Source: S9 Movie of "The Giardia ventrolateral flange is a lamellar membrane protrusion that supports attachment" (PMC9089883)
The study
The authors study the ventrolateral flange, a thin membrane sheet around the edge of Giardia lamblia trophozoites (the parasite stage that attaches to the gut), and Flangin, a protein they investigate in connection with it. They lower protein levels with translation-blocking morpholinos and examine the cells about 24 h later.

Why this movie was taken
It is a representative flow chamber challenge. Trophozoites attached for 1 h in a microfluidic channel at 37 °C. Left: standard control morpholino. Right: Flangin morpholino. Phase contrast, 20× objective, 2 frames per second, no fluorescent marker. The protocol is 20 µL/s for 30 s to clear swimming cells, a 5 s ramp, then 100 µL/s. The printed clock runs from 0.50 to 45.50 s; peak flow starts at 35 s. Coloured lines are manual TrackMate paths of individual cells from 35 s over about 10 s; they are already drawn in the first frame, so they do not show earlier movement. What each colour means is not stated. No scale bar.

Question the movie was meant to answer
How do control and Flangin-knockdown cells behave when challenged with fluid flow, and do they differ?

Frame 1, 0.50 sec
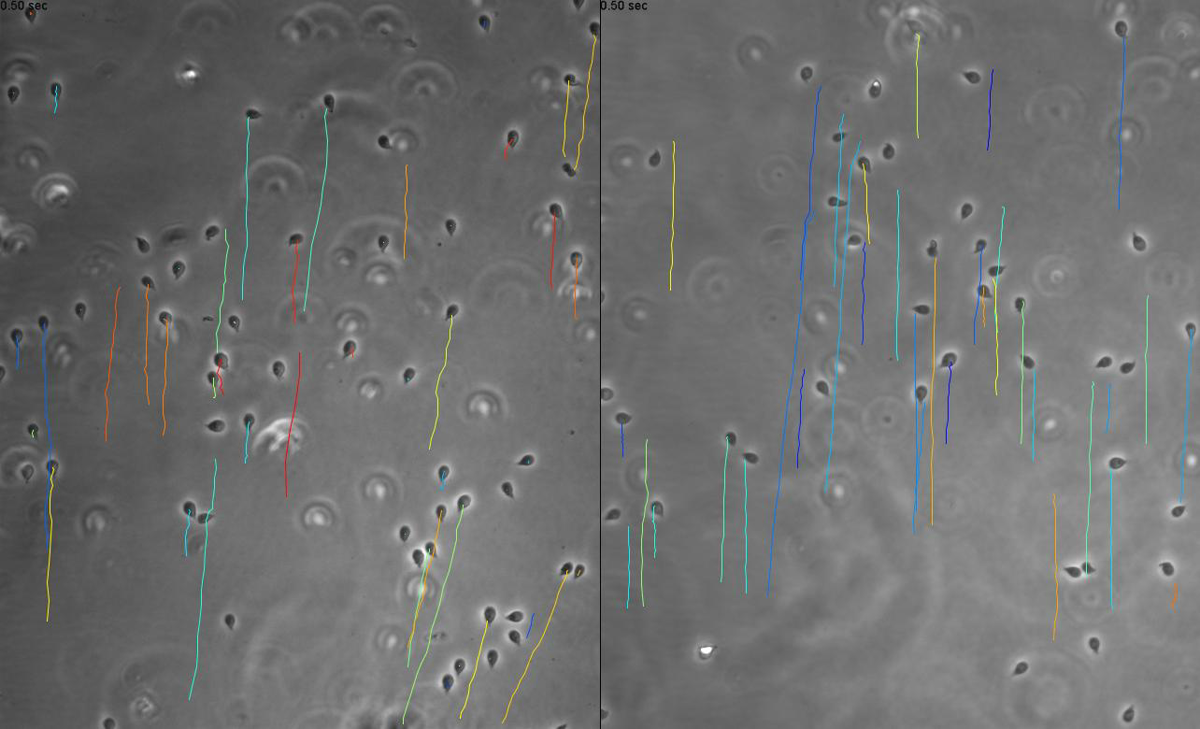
Giardia trophozoites live by holding on to the gut lining against flow, and here they are doing so on the wall of a microfluidic channel. Each cell is a flattened teardrop, broad at the front and tapering toward the tail. Its ventral face carries a microtubule-based disc, generally thought to grip like a suction cup, while four pairs of flagella drive swimming and help position the cell. Around the cell edge runs the ventrolateral flange, a thin membrane sheet that probably adds contact with the surface or helps seal it; in other work it touches the surface first, while cells skim, before the disc rim seals (PMC3150270). Lowering Flangin tests whether the flange matters when shear pulls on the cell; disc, flange and flagella are not resolved at this magnification.

At 0.50 s, at the start of the gentle clearing flow, both control and knockdown populations contain many sharply focused, dark teardrops lying at the wall, as expected of attached cells. Flangin knockdown therefore has not abolished settling or, apparently, attachment, though one frame cannot prove grip. The blurred, ringed bodies lie out of focus and may be swimmers or cells attached to the opposite wall. Control cells are somewhat more numerous, but that could reflect loading. The drawn paths belong to the later peak flow; most control paths already begin at a cell, whereas many knockdown paths begin at empty spots, so those knockdown cells must still reposition.

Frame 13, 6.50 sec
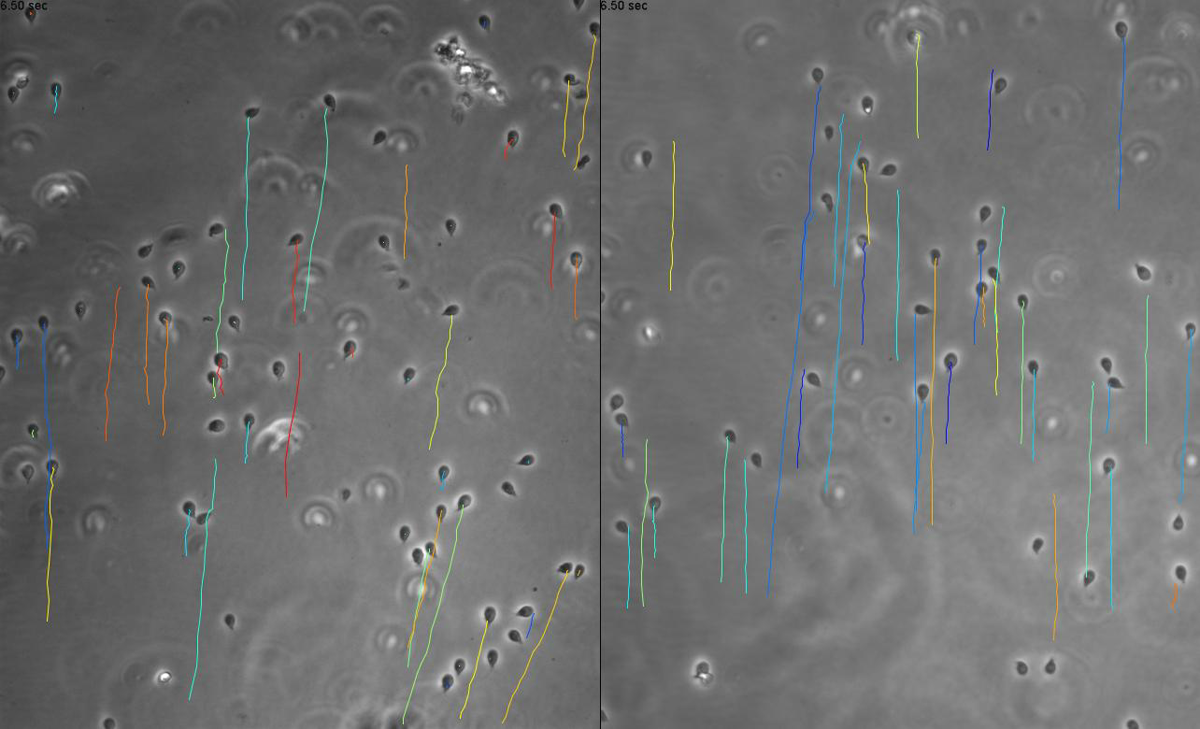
Both populations are keeping their grip under the gentle clearing flow, but the Flangin-knockdown cells hold their places less firmly. Most control cells stay at the same spot for these 6 s. A few pivot with little displacement, one near the side edge creeps a short way, and a loose cell drifts downstream past its fixed neighbours.

Many knockdown cells instead turn and shift by up to about a body length or more while remaining sharply focused at the wall. They go sideways and upstream as well as downstream, so drag alone is a poor explanation. Probably their flagella are turning or skating them over the glass while the disc holds weakly or intermittently. A weakened flange could loosen that hold, but this pair of fields cannot separate that from chance differences in how many cells were fully attached.

Several of these cells have only now reached their track starts, so the earlier inference of cells holding still applies mainly to controls.

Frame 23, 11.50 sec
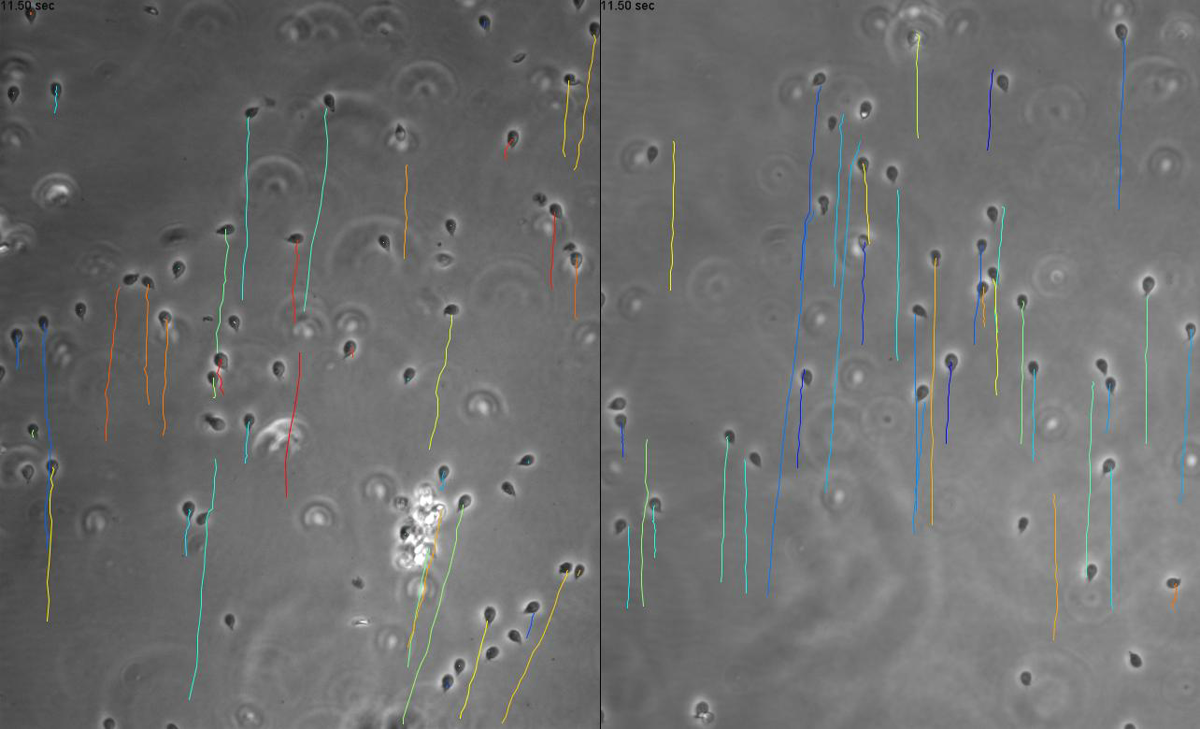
Control cells keep their grip even when a large bright clump, probably aggregated cells and debris, is carried through them. Several teardrops along its path reappear at the same spots once it has passed, so most of these holds tolerate close disturbance as well as gentle shear. The cells now beneath it cannot be judged. Control hold is not absolute, though: one cell slides about two body lengths to sit beside a neighbour. Another, lying over an out-of-focus body near the clump's early path, had begun turning before the clump arrived; it pivots from tail-downstream through crosswise to tail-upstream while edging about a body length sideways. Flow alone would not point a tail upstream, so this control cell is probably turning under its own flagella. Darker loose cells also drift past the attached ones.

Knockdown cells remain more restless. Several turn or edge by a fraction of a body length, some upstream, and a few in the lower field travel farther, consistent with flagella moving weakly held cells. Yet many others have not moved, so the earlier contrast is one of degree. Low Flangin evidently still permits stable attachment at this flow, and the peak-flow test is yet to come.

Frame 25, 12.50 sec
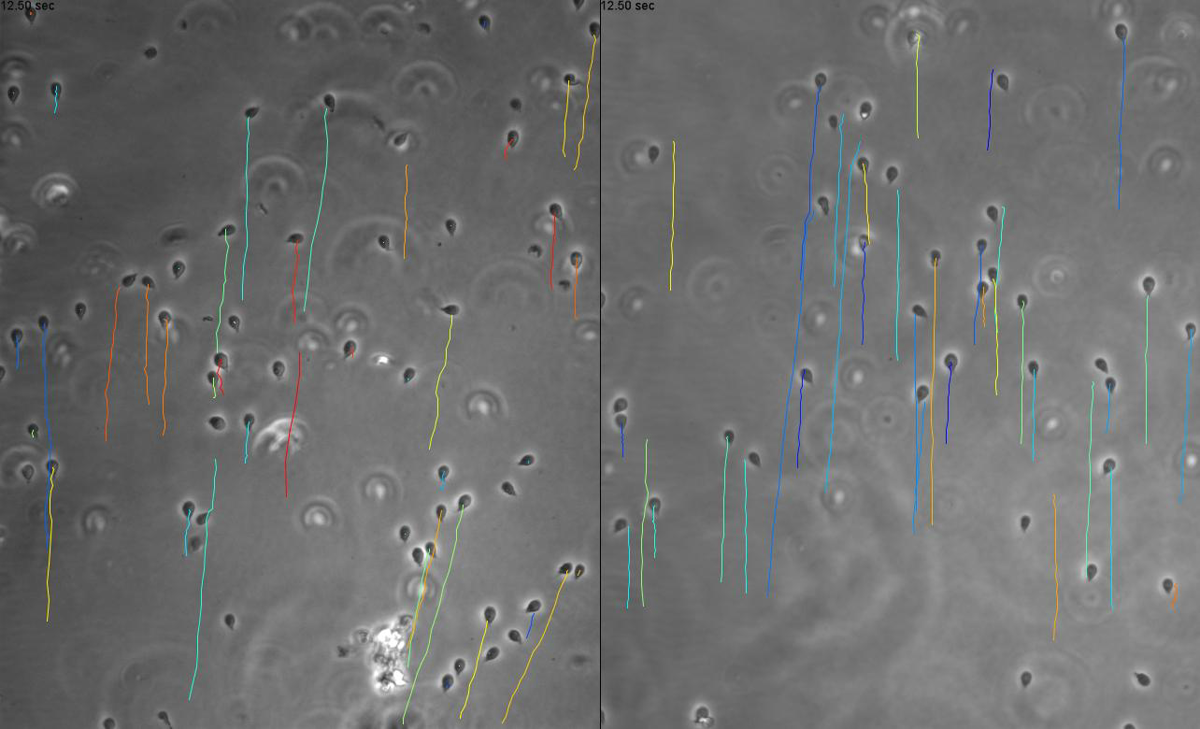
Control cells again prove firmly held. As the clump moves on downstream, it uncovers four sharply focused teardrops that could not be judged before, and they keep their places over the next half second. They were probably attached beneath it throughout, with the clump passing above them or only brushing them, because debris carrying them along would have taken them with it. The clump covers about seven body lengths per second and loose cells drift at a broadly similar pace, while no fixed control shifts by as much as a quarter of a body length; attachment, not absence of flow, therefore explains why those cells stay. One control cell swings its tail around without leaving its spot, probably by flagellar beating or drag while the front keeps its hold.

Flangin-knockdown cells are quieter than before. Almost all stay put, and the clearest exception creeps downstream by about a body length. Their earlier restlessness is thus intermittent, and over this second it hardly separates them from controls.

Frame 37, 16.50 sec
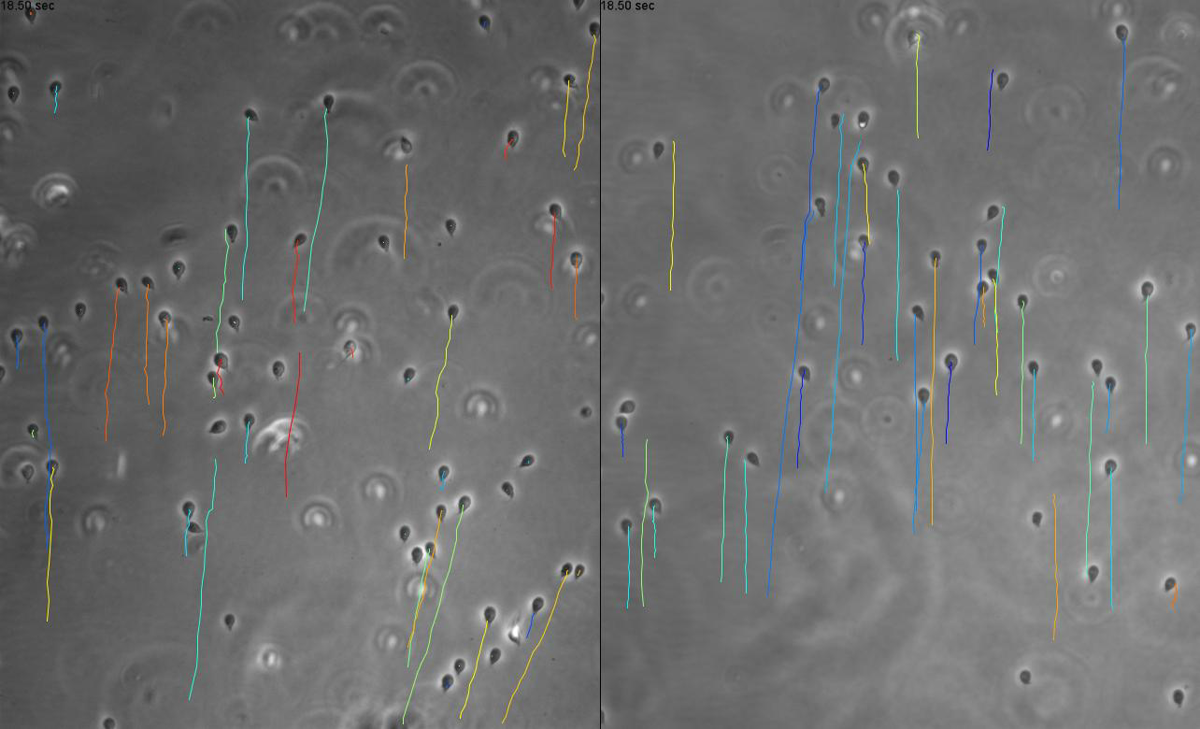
By the printed 18.50 s, control cells have held through six more seconds of gentle flow, and the clump has left the field. Most keep their spots. Several that lay across the flow, including one of a side-by-side pair, have turned until their narrow tails trail downstream, with only slight displacement. Drag on the tail could swing a body held near its disc, though flagellar beating could too. The control cell over the out-of-focus body instead keeps changing direction and again ends with its tail upstream, which favours flagella there. Loose cells still pass, so clearing is incomplete; a bright, out-of-focus object makes one mid-field cell hard to judge.

Flangin-knockdown cells also mostly hold, but more of them shift by a fraction of a body length, some sideways or slightly upstream. One near the downstream edge travels about two body lengths, mostly across the flow, then stops. Drag would carry it straight downstream, so this supports intermittent, flagella-assisted skating rather than failed attachment; it does not yet show weaker resistance to shear.

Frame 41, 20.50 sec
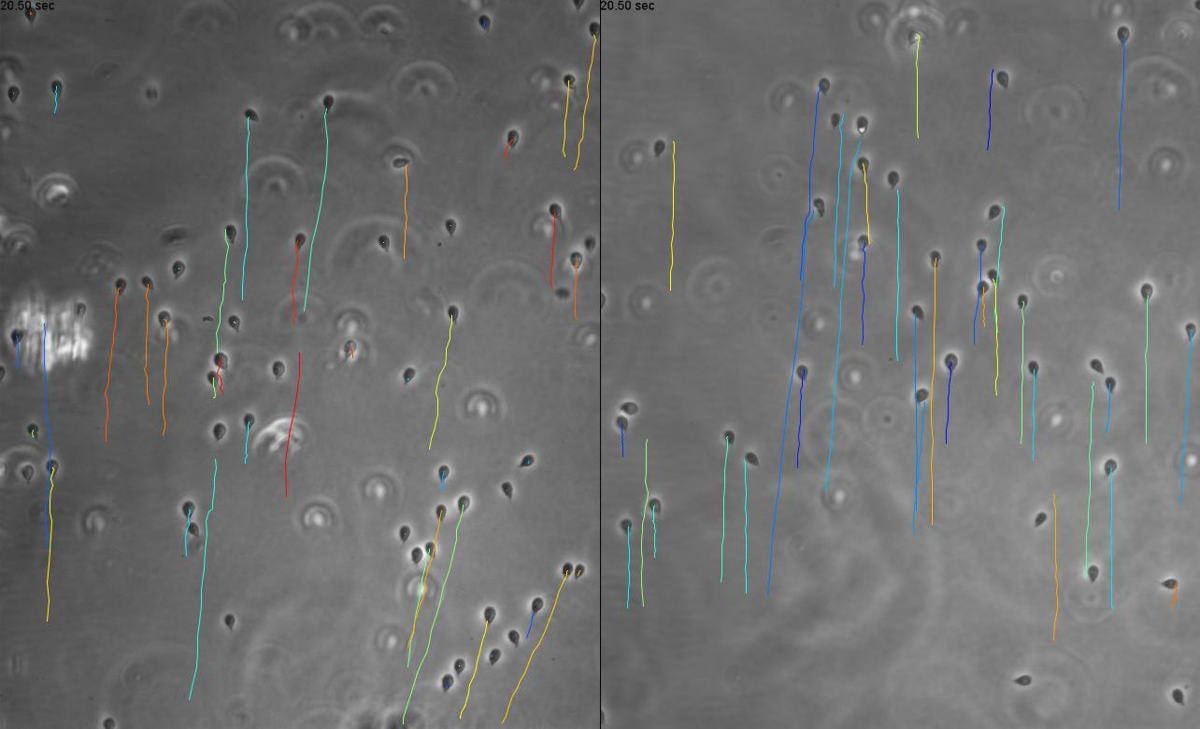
Flangin-knockdown cells stay attached but keep turning on the spot. Over these 2 s most hold position, while a cell near the downstream edge and another near the far side rotate from tail-downstream to crosswise. A third, above a neighbour, swings its tail obliquely. Steady drag should push tails downstream, so these turns probably come from flagellar beating, with the disc acting as a pivot. They show mobility at the attachment site, not detachment.

Control cells mostly hold without turning, though one mid-field cell swings from crosswise to tail-downstream, as drag would favour. The restless control over the out-of-focus body moves about a body length downstream over successive half-seconds while its tail swings from upstream to crosswise; it now sits at the start of its later track. Because it was already pivoting and pointing its tail against the flow, this looks more like flagellar skating than drag overcoming its grip, so such movement is not unique to knockdown.

A second bright clump has swept in, hiding at least one control cell, while those at its edges remain in place. Gentle flow still separates the populations only by degree.

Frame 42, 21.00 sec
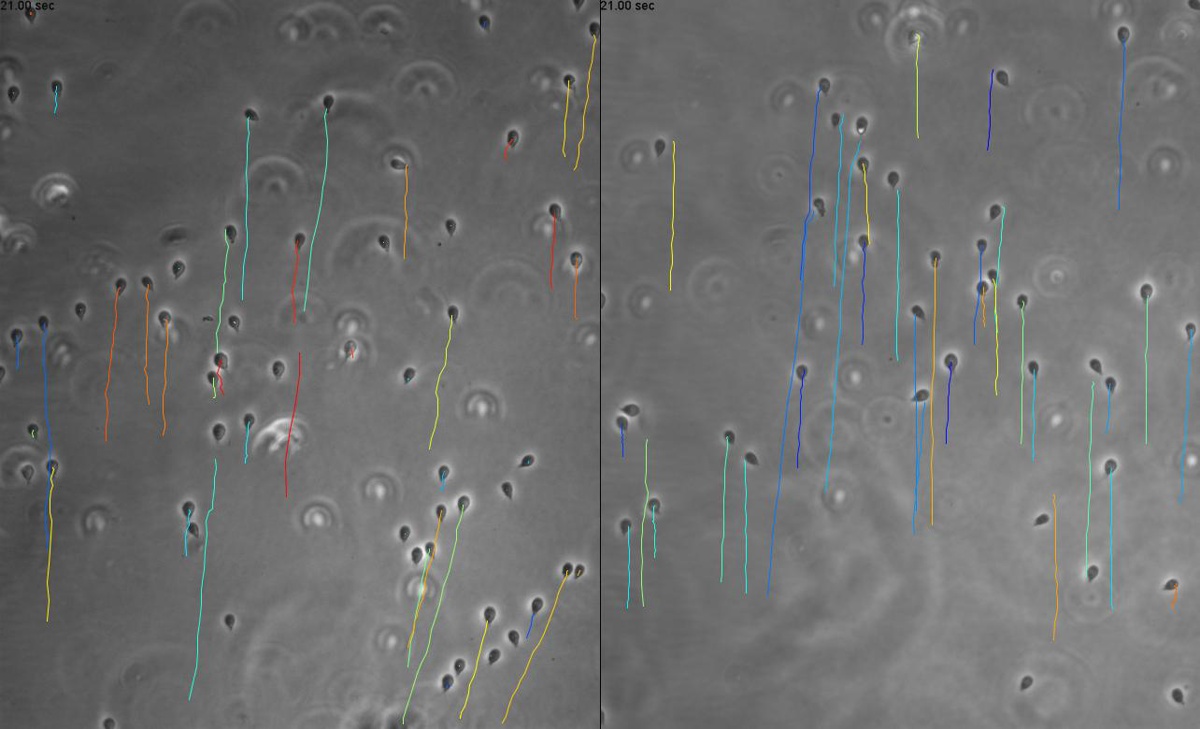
Control cells keep their hold as the second clump leaves. It uncovers one sharply focused teardrop at the start of its later track, and the cells that had shown at its edges have not shifted. The clump was streaked along the flow and has crossed the rest of the field, more than twenty body lengths, within half a second, whereas the first clump covered only two to four in that time. It was probably riding higher above the wall, where flow is faster, although the flow itself may have quickened since, because other loose material is now streaked too. Its passage is therefore weak evidence of grip strength. A few blurred or dark cells elsewhere in the control field also vanish, most likely loose cells being washed out, while their neighbours stay.

Flangin-knockdown cells also hold position, with a few still pivoting. One low in the field swings from crosswise toward tail-downstream, while another turns slightly more crosswise. Such opposite turns under the same gentle flow fit flagellar beating around an attached disc better than drag alone. Neither population visibly loses an attached, tracked cell.

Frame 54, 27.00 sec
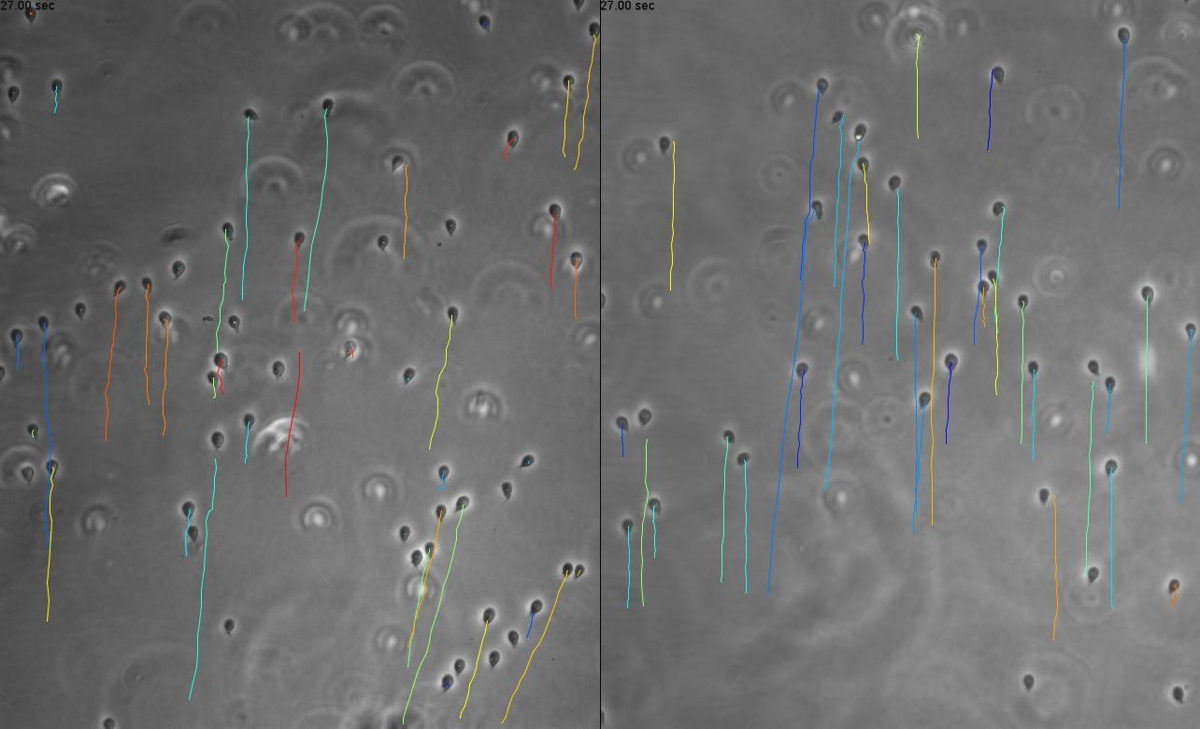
Flangin-knockdown cells remain attached but are still repositioning, while control cells barely move. Over these 6 s several knockdown cells that lay crosswise or oblique turn until their tails trail downstream, including one beside a neighbour near the side edge that also shifts sideways by over half a body length. Flow can align a body pivoting near its disc, so drag may contribute more here than in the earlier mixed turns. Drag cannot explain a low-field cell that straightens while advancing gradually upstream by about a body length. Flagellar thrust with the disc only loosely engaged is the likeliest cause, which strengthens the skating interpretation.

Most control cells keep both place and orientation; one mid-field cell slips about half a body length downstream. Loose material still streaks past both populations, yet no tracked cell is visibly lost. Low Flangin is so far associated with more movement at the wall, not release. Whether that predicts weaker resistance awaits the stronger flow.

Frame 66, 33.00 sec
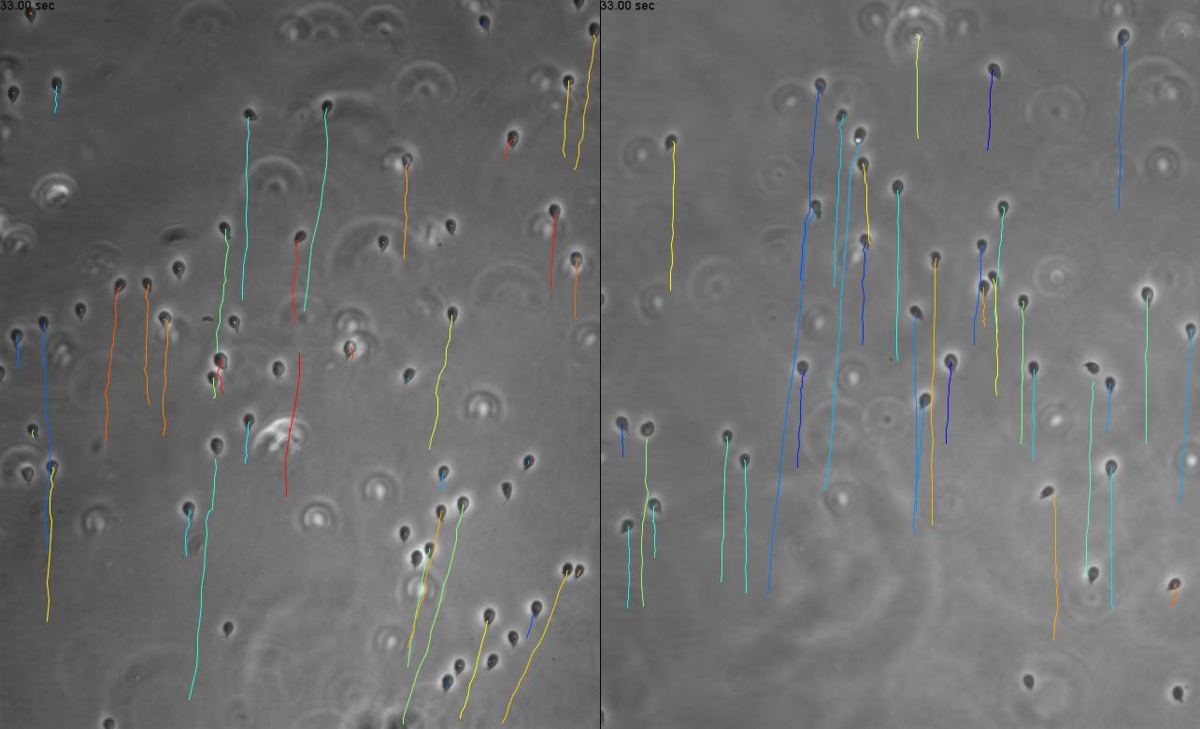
Both populations are still gripping as the flow begins to rise, but a control cell is the one visibly lost. By the protocol, the ramp starts at 30 s. This control cell, just downstream of a neighbour, creeps roughly a body length downstream by 30.00 s and is gone by 31.00 s, while the neighbour stays put. It was already slipping before the ramp, so its hold was probably weak or partial and rising drag may have finished the release. Nearly all other controls hold, with only small shifts.

Flangin-knockdown cells keep repositioning without visibly letting go. One beside a neighbour turns crosswise, then straightens about half a body length or more downstream. Another edges sideways, and a third slightly upstream, against the drag. Two end with tails crosswise even as flow increases, so flagellar beating probably still competes with drag. Greater movement at the wall has therefore not yet become greater loss.

